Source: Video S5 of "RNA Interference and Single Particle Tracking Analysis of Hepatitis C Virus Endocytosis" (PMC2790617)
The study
The authors use RNA interference to look for host genes needed for HCV entry, and track single fluorescent HCV particles in live human hepatoma cells (Huh-7.5) relative to host proteins.

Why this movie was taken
It is part of the work on HCV and the actin cytoskeleton. Huh-7.5 cells transiently express GFP-actin (green). HCV particles, labelled with the lipophilic dye DiD (red, Cy5 channel), were bound on ice for 1 h, then the cells were shifted to 37°C for imaging. The caption says 2 µM cytochalasin D, an actin-depolymerising drug, was added at 850 s, the image plane was readjusted, and imaging went on for another 365 s; the main text instead gives 20:15 (min:s) for the addition. One merged panel, a cropped cell region. Methods give alternating Cy5 and GFP exposures (100 ms) every 5 s; spinning disc confocal, 100× objective. A clock in seconds is printed; its final digits are hard to read (the caption implies about 1215 s in total). Playback 10× real speed. Scale bar 10 µm.

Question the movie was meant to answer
How does the virus particle move relative to actin, and does its movement differ before and after the drug?

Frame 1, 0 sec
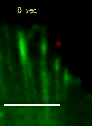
This is the edge of a human hepatoma cell just after warming, with a single hepatitis C virus particle not yet taken in. GFP-actin, which labels both filaments and the unassembled pool, picks out several roughly parallel bundles running from the diffusely labelled cell body toward the margin. Their brightest stretches lie near the outer ends, so filaments are probably densest there; the bundles could be filopodia or retraction fibres with roots in the cortex. The DiD-labelled particle sits beyond the visible actin, about 2-3 µm past the bright tip of one bundle and nearly in line with it. It may be held on a protrusion too thin or dim to see, but adhesion to the substrate is also possible.

From other work, HCV attaches through glycosaminoglycans and receptors such as CD81 and SR-BI, later engages claudin-1 and occludin, and enters by clathrin-mediated endocytosis. Binding on ice allows attachment while blocking uptake, so warming starts entry roughly in synchrony. Other viruses "surf" along filopodia toward the cell body, carried by retrograde actin flow and myosin. If HCV does likewise, the particle should track inward along a bundle, and cytochalasin D, which caps growing filament ends, should stop it. One still frame shows position only, not attachment or movement.

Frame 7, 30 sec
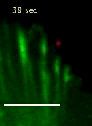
The HCV particle is held fast and has not begun to travel: over 30 s it stays just outside the visible actin, with no net displacement beyond a fraction of its own spot. A particle this small diffusing freely would be lost between exposures, so something tethers it. It could be receptors or glycosaminoglycans on a very thin protrusion, or the glass itself; immobility alone cannot tell these apart. Retrograde flow of 1-5 µm/min, as reported for filopodia in other cells (PMC2518865), would have carried a coupled particle 0.5-2.5 µm inward. Either it is not yet coupled to flowing actin or flow here is slow.

The actin bundles also keep their arrangement, with only small changes in brightness and tip outline. A faint GFP-actin margin arches between two bundle ends, so those bundles are probably ribs within a thin lamella, and their dense outer ends may be anchored at adhesions, rather than free filopodia.

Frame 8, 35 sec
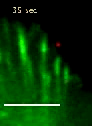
The virus–actin arrangement holds over these 5 s: the HCV particle stays tethered just beyond the visible actin. It sits about 0.2 µm nearer the bundle below it, but that is around one camera pixel, so it is not yet evidence of transport. Filopodial flow of 1-5 µm/min in other cells (PMC2518865) would carry a coupled particle 0.1-0.4 µm in this time, so a shift this small cannot decide; only a sustained inward drift over later frames would count.

GFP-actin brightens across the cell body and between the bundles together, while the bundles keep their number and spacing. This is probably a slight focus change bringing more cytoplasm into the plane, rather than assembly. GFP-actin does not become brighter simply by polymerising, and local filament growth should brighten particular bundles or the margin, not the whole cell region. The small changes at bundle tips fall under the same caution. The faint margin persists beside the outermost bundle, which still fits ribs within a thin lamella.

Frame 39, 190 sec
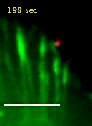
The cell edge has come out to the virus, rather than the virus travelling in. A faint web of GFP-actin between two neighbouring bundles becomes clear beside the HCV particle by about 110 s. By 190 s it forms a brighter arch running from one bundle to the tip of the next, with the particle at its outer edge. The margin beside the outermost bundle dims meanwhile, so focus alone is a poor explanation; a thin lamellipodium, probably built by branched actin assembly, is likelier. Whether the virus triggered it or simply lay in its path cannot be told here.

The particle has shifted only about 0.2 µm in 155 s, whereas coupling to a 1 µm/min retrograde flow would have brought it in about 2.5 µm. It is therefore still anchored, and not yet surfing. Contact with actin-rich membrane is now plausible, but overlap at this resolution does not prove binding or uptake. Its brighter DiD signal probably reflects focus; fusion this early, outside an acidic endosome, would be unexpected.

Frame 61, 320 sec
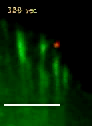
The actin web beside the virus contracts and fades, and the HCV particle starts to creep inward. The arch between the two bundles stays clear until about 235 s, then draws in to a small patch between the particle and the bundle tip below it. Its GFP-actin falls by about 60% by 255 s, but the bundles and the deeper cell also dim by about 30% over the same seconds, and all partly recover together. Loss of focus therefore explains much of the fading; some local disassembly or retraction is still likely because the web changes shape and loses more than the bundles do. It may have been a transient ruffle.

The particle moves about 0.3 µm in 110 s, gradually toward the cell and more nearly in line with the bundle, while the bundles shift much less, which argues against stage drift. That is roughly 0.17 µm/min, far below typical filopodial flow. Retracting membrane may be towing it, or it may be weakly coupled to slow actin flow. Slightly more GFP-actin seems to overlap it now, but this does not establish binding or uptake.

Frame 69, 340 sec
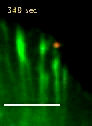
The HCV particle has stalled at the cell edge: over these 40 s it moves less than 0.1 µm, within localisation error, so the slow inward creep of the previous interval has not become sustained transport.

GFP-actin recovers from about 320 s in most bundles and the cell body, so the earlier dimming was mainly focus rather than bleaching. The outermost bundle recovers much less and looks thinner, perhaps through local filament loss or a different height. A faint GFP-actin margin again runs between the bundle tips to the particle, with a weak strand joining it to the bundle below. It returns in step with the bundles, so a thin lamella may have persisted there out of focus, although some re-extension is possible.

More GFP signal overlaps the particle, but it rises with the bundles. That fits a virus sitting on thin actin-supported membrane without showing that actin is recruited to it or that uptake has begun.

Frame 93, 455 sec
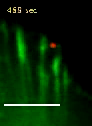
The HCV particle has begun to move, but across the margin toward the neighbouring bundle rather than down the bundle below it. It stays put until about 420 s, then shifts roughly 0.6 µm in 35 s, about 1 µm/min, while the bundles keep their positions. This is several times faster than the earlier creep. The speed resembles filopodial actin flow in other cells, but the sideways path argues against simple transport along the nearest bundle. The virus may be diffusing or being pulled sideways with its receptors in the membrane, or riding a contracting actin web toward the next bundle; one short run cannot separate these.

GFP overlap with the particle falls by about 400 s while most bundles stay bright, so local actin probably thinned or withdrew before the move. By 455 s the lower bundle's tip has extended slightly and a faint margin arches outside the virus, suggesting thin lamella now surrounds its position. Uptake is not shown. The general dimming after 400 s could be focus or bleaching.

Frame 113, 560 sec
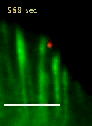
The HCV particle keeps working its way along the cell margin toward the neighbouring bundle, in steps rather than steadily. It shifts about 0.3 µm by 475 s, then holds within error until about 525 s, and moves roughly another 0.3 µm by 545 s. The net shift of 0.5-0.6 µm averages about 0.3 µm/min, so the 1 µm/min run before it was a burst, not a lasting speed. The bundles barely move sideways, so the virus really closes on its neighbour, but it still makes no progress down any bundle toward the cell body.

The faint GFP-actin margin outside the virus fades by about 545 s while the bundles are brighter overall, leaving the particle at the visible edge. The web between the bundles may therefore be retracting or contracting and pulling a membrane-bound virus with it; intermittently confined receptor diffusion would also fit. The lower bundle lengthens slightly. Since GFP-actin recovered, the dimming after 400 s was mainly focus. Uptake remains unshown.

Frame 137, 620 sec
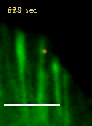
The HCV particle has reached the neighbouring actin bundle and, for the first time, moved substantially inward. Over these two minutes, to 680 s, the virus holds until about 590 s, moves nearly 0.5 µm inward by 600 s, pauses until about 640 s, then shifts sideways onto the bundle's flank and inward again. Its net displacement is about 1.4 µm, roughly 0.7 µm/min, with an inward component near 0.5 µm/min.

All the main bundles draw back together by about 0.3-0.5 µm, without matching sideways movement. That accounts for perhaps a third of the virus's inward gain; about 0.8 µm remains relative to the actin. Local edge retraction and rearward actin flow could both be carrying it. The pauses suggest intermittent coupling, perhaps receptor-bound virus engaging and losing flowing actin; constrained membrane diffusion remains possible. A faint GFP-actin margin lies outside it, placing it over the lamella. GFP overlap fluctuates between moments, so neither actin recruitment nor uptake is established.

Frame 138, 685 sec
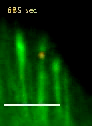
The HCV particle has jumped from the bundle's flank onto its axis and further inward, too fast for ordinary surfing. Within one 5 s clock step it shifts about 1 µm, roughly 0.7 µm of that toward the cell body, and GFP-actin now lies both outside and inside it along the bundle. That is about 11 µm/min, against 0.5-1 µm/min in its earlier runs and 1-5 µm/min for filopodial actin flow in other cells (PMC2518865).

GFP-actin brightens across the whole cell in the same step, so the focus was probably readjusted, perhaps with a pause the clock does not show; a slower run could be hidden in such a pause. If the clock is true, brief release, diffusion in the membrane and capture by the bundle fits better than steady rearward flow. The bundle tips and the faint margin shift slightly outward, by about 0.2 µm, so edge retraction cannot have carried the virus inward.

GFP-actin is brightest just outside the virus rather than around it, so neither recruitment nor uptake is shown.

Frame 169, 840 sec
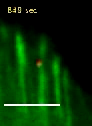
The HCV particle is being drawn toward the cell body along its actin bundle, the most sustained inward run so far. It gains about 1.4 µm in 155 s, roughly 0.5 µm/min. It advances until about 760 s, then mainly slips some 0.3 µm onto the bundle's flank, and speeds up again to about 1 µm/min after 815 s. Microtubule motors usually move cargo far faster, so slow, intermittent coupling to rearward-moving actin, perhaps through receptors, fits better.

A brighter GFP-actin patch just outside the virus stays put while the gap between them widens. That weakens simple carriage by the whole bundle, though filaments could flow through a stable patch or in a separate cortical layer. The leftmost tip draws back while the outermost bundle becomes clearer, so general edge retraction is unlikely.

Unlike the sudden step before it, this run is spread over many regular 5 s exposures without a matching change in focus, so it is the better evidence for slow transport. By the caption this is still pre-drug baseline; uptake remains unshown.

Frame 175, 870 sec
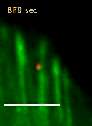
The HCV particle keeps moving toward the cell body along its bundle's flank, almost without pause and faster than over most of the previous interval. It gains about 0.65 µm in 30 s, roughly 1.3 µm/min, at the quick end of its earlier runs. GFP-actin densities in two bundles, including the patch outside the virus, appear to shift inward by a few tenths of a micrometre while the leftmost tip stays put. That hints at rearward filament flow under the virus, although the shifts are small and the virus still outpaces its patch.

The clock has now passed the caption's time for cytochalasin D, 850 s, without a visible focus jump, bundle breakdown or slowing. The drug may not yet have acted, or may be added later, as the main text says, so this run is no test of actin dependence.

A second DiD spot appears about 7 µm farther in at 860 s and is gone 5 s later, probably an unbound particle or dye aggregate crossing the focal plane. It tells us nothing about the fate of the tracked virus, whose uptake remains unshown.

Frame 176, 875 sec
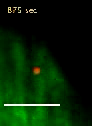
The cell has probably just been disturbed by the cytochalasin D addition, and what looks like sudden actin loss is better explained by a new focal plane. Within one 5 s clock step every GFP-actin bundle blurs and dims together, yet faint bundles persist in nearly the same arrangement and actin stays bright deeper in the cell. In other cells the drug usually takes tens of seconds to minutes to disrupt bundles, so this is not yet evidence of depolymerisation, unless the clock omits a pause.

The HCV particle stays bright and looks larger while the bundles blur, so it may sit at a different height from them, perhaps on the upper membrane. It appears 0.8 µm farther inward, but the bundles shift sideways with it and the margin also looks displaced. Most of this jump may therefore be stage or focus movement, not transport. The real drug test starts from this new position, and the pre-drug baseline probably runs to 870 s.

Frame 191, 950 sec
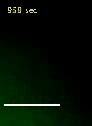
The HCV particle stays on its inward course beside its bundle until 940 s, and then both virus and actin drop out of view. It shifts about 0.5 µm inward by 890 s, but the blurred cell shifts almost as far, so little of that need be transport. It gains some 0.4 µm more over the next 45 s, with almost none in the last 15 s. Against the bundles, which are sharp again at 940 s, it lies about 1 µm farther inward than at 870 s. That average, near 0.8 µm/min, is no slower than its pre-disturbance pace, although the changes of plane make it uncertain. The final stall could be another pause in coupling to actin or an early drug effect.

The GFP-actin bundles at 940 s keep the same arrangement, which confirms that the earlier blur was focus rather than depolymerisation. The DiD spot is gone by 945 s, and at 950 s only a weak GFP haze remains. Cytochalasin D would leave unassembled GFP-actin fluorescent and would not erase DiD, so loss of focus explains this better than actin collapse or viral uptake.

The drug may have been added at 875 s, leaving bundles intact 65 s later, or only around 950 s.

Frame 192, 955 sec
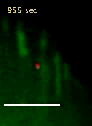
The HCV particle and the actin bundles are both still there, so neither was lost at 950 s. Within one 5 s clock step the GFP-actin bundles return, still nearly parallel and reaching the margin, which is far too fast for filaments to disassemble and rebuild. The cell was out of focus, perhaps while the drug was added or the image plane readjusted.

The virus now lies about 1 µm to the side of its bundle's axis and some 4 µm inward of the bright outer patch, over diffuse GFP-actin. It could be held by cortical actin or membrane receptors rather than by the bundle itself. With focus lost in between, any displacement since 940 s cannot be called transport.

If cytochalasin D went in at 875 s, the bundles have largely withstood about 80 s of it, perhaps because cross-linked filaments turn over slowly; if at 950 s, it has barely had time to act. Uptake remains unshown.

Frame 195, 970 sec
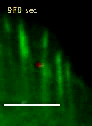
The cell's actin bundles are intact and the HCV particle has stalled beside one of them. The particle slips about 0.4 µm inward by 965 s, then returns, leaving a net shift near 0.2 µm. It still sits about 1 µm from the bundle's axis and some 4 µm inward of the outer patch. Some of that back-and-forth is probably stage or focus settling, since the bundles also shift slightly. Fifteen seconds without inward progress is shorter than several pre-drug pauses, so it cannot be attributed to lost actin flow.

GFP-actin dims at 960 s, then brightens everywhere, cell body included, which indicates refocusing rather than assembly. The sharp bundles show no clear breakage or clumping, so any cytochalasin D present has not yet visibly dismantled them; it could still have slowed turnover or flow.

By 970 s the particle's signal stretches toward the bundle. Movement between or during exposures is likelier than a real tether, and uptake remains unshown.

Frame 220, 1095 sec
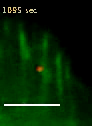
The HCV particle makes almost no headway relative to the actin around it, which is what a loss of actin-driven transport would look like. It holds until about 1025 s, shifts about 0.6 µm inward by 1055 s, then stays at that depth for 40 s. Yet the bright outer patch of its bundle and the other bundles also shift inward by about 0.6 µm between 985 and 1095 s, so the virus-to-patch gap barely changes. Before the disturbance, the virus was outpacing that patch. Cell-edge retraction or stage drift could now be carrying both. After about 1080 s the virus also slips a few tenths of a micrometre sideways, away from its bundle.

If cytochalasin D was added at 875 or 950 s, stalled actin flow is plausible, but this virus also sat still for long periods before any drug. The bundles persist without obvious fragmentation, so any drug effect is probably on filament turnover first. GFP-actin and DiD dim together at 1095 s, favouring focus over disassembly.

The stretched signal is compact again by 990 s, arguing against a tether. GFP signal at the virus exceeds that on its far side but only matches that toward the bundle, so it reflects the bundle's nearness and not clear local recruitment. Uptake remains unshown.

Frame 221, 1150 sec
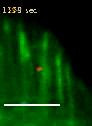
The HCV particle stays where it was, and only the focus has changed. In this 5 s step it shifts less than 0.2 µm, mostly sideways; even at its pre-drug pace of 0.5-0.9 µm/min it would have gained under 0.1 µm, so this step alone says nothing about transport. Added to the preceding wait, it makes about 45 s without inward progress, still within the range of its pauses before the disturbance.

The GFP-actin bundles brighten together with the cell body and reappear sharp, continuous and in the same arrangement. That confirms that the 1095 s dimming was focus rather than disassembly, since filaments could not be lost and rebuilt so fast throughout the cell. If cytochalasin D is already acting, cross-linked bundles have withstood it for 150-225 s, whichever disturbance marks its addition.

GFP signal at the virus does not rise with the neighbouring bundle, which again argues against actin gathered on the particle. Uptake remains unshown.

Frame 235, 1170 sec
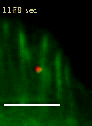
The HCV particle remains parked beside its actin bundle, so inward transport has effectively stopped. Over these 70 s the particle shifts less than 0.2 µm, against 0.6-1 µm at its pre-drug inward pace. The halt now spans roughly 115 s from 1055 s, longer than its pauses after it reached a bundle before the disturbance, though not its initial wait at the margin. The bundles hold position too, so the drift or retraction that moved virus and actin together has also largely ceased.

That fits cytochalasin D slowing actin flow while cross-linked bundles survive, but capture at an entry site would look the same. GFP-actin dims gradually in both bundles and cell body after about 1135 s while the DiD signal stays strong. Focus or bleaching explains this more readily than depolymerisation, which would release GFP-actin into the diffuse pool. The bundles keep their arrangement, and uptake remains unshown.

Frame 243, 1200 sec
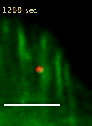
The HCV particle still makes no headway toward the cell body, so the halt now spans most of the post-disturbance record: about 155 s by 1210 s. At its pre-drug pace the virus would have gained 0.3-0.6 µm in these 40 s. Instead it edges only about 0.2 µm sideways toward its bundle, close to localisation error. This further supports stalled actin flow under cytochalasin D, though capture at an entry site remains possible.

The bundles still stand. The outer patch of the virus's own bundle keeps its length, and the inner end of the neighbouring bundle remains a faint, hooked extension without brightening relative to the rest. In other cells this drug can gather actin into foci, but none forms clearly here, so either the cross-linked filaments turn over slowly or too little drug has acted. In spreading cells the same dose stopped lamellipodial flow at once yet spared flow behind it for up to two minutes, and left large adhesions intact (PMC2535565); anchored bundles could survive here similarly.

GFP overlaps the virus mainly on its bundle-facing side, which reflects proximity rather than recruitment; uptake remains unshown.

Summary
HCV probably binds receptors on the cell surface, and slow actin flow can carry such membrane-bound cargo inward. The cell edge here is a thin lamella ribbed by GFP-actin bundles. The DiD-labelled particle stayed tethered at or just beyond the margin for about 420 s, creeping only about 0.5 µm while a faint actin web came and went beside it. From 420 to about 640 s it moved in bursts, mainly sideways, to the neighbouring bundle. It then travelled along that bundle toward the cell body, gaining about 3 µm inward between 580 and 840 s. About 0.7 µm of this came in one 5 s step at 685 s, too fast for flow and coinciding with a focus change; the rest averaged about 0.55 µm/min. It was still moving at 870 s. Focus disturbances at 875 and 945-950 s fit drug addition and refocusing. From 955 s to the end, at 1210 s, the particle shifted only about 0.6 µm, all before about 1055 s, and the bundles shifted much of that too; relative to them it gained about 0.4 µm. The bundles persisted throughout. Weak or intermittent coupling to flowing actin explains this best. Uptake was never shown.

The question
The movie answers partly. The particle moved from beyond the actin margin (0 and 340 s) to a bundle's flank (840 s), at a pace suited to slow actin flow; in HeLa cells flow and papillomavirus on protrusions average about 2 µm/min (PMC2518865). Relative to actin, its inward speed fell from about 0.5 µm/min or more before the disturbance to about 0.1 µm/min after 955 s, so movement does differ. Cytochalasin D is a likely cause: at the same dose it slowed papillomavirus within 10-60 s, leaving it stuck or diffusing (PMC2518865). It is not proven here. The particle also sat still for 420 s without drug, its gain of about 1 µm relative to the bundles between 870 and 940 s shows no clear slowing if the drug went in at 875 s, no vehicle control is shown, and capture at an entry site would look similar. In the companion movie without drug, a particle ran about 3 µm along a filopodium in 115 s and later moved back, so stops and reversals occur naturally. The text's 20:15 equals 1215 s, the caption's whole imaging time, so 850 s is more credible. One particle cannot establish actin dependence.

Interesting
1. The virus bypassed the bundle nearest it, crossing about 3 µm sideways to another. A contracting lamellar web or receptor diffusion could do this. The path is clear, the mechanism is not. Tracking labelled CD81 with many particles, with and without Arp2/3 inhibition, would separate them.

2. The virus outpaced its bundle's bright actin patch: the gap grew from about 1.6 µm at 740 s to 2.4 µm at 840 s and 4 µm at 955 s. The bundle may be anchored while a cortical layer carries the virus. I am moderately sure of the growth to 840 s, less of the later part, which spans the focus changes. Actin speckle imaging, an adhesion marker and blebbistatin would test it.

3. The bundles survived without clear shortening or foci 260-335 s after the possible drug additions. Once focus settled, near 985 s, the margin did not advance; it drifted slightly inward with the bundles. In spreading cells this dose stops lamellipodial flow at once but spares flow behind it for up to two minutes, and leaves large adhesions intact (PMC2535565), so adhesion-anchored, cross-linked bundles may outlast the virus's transport. The local dose could also have been low. Vehicle controls, FRAP of GFP-actin and latrunculin would tell.

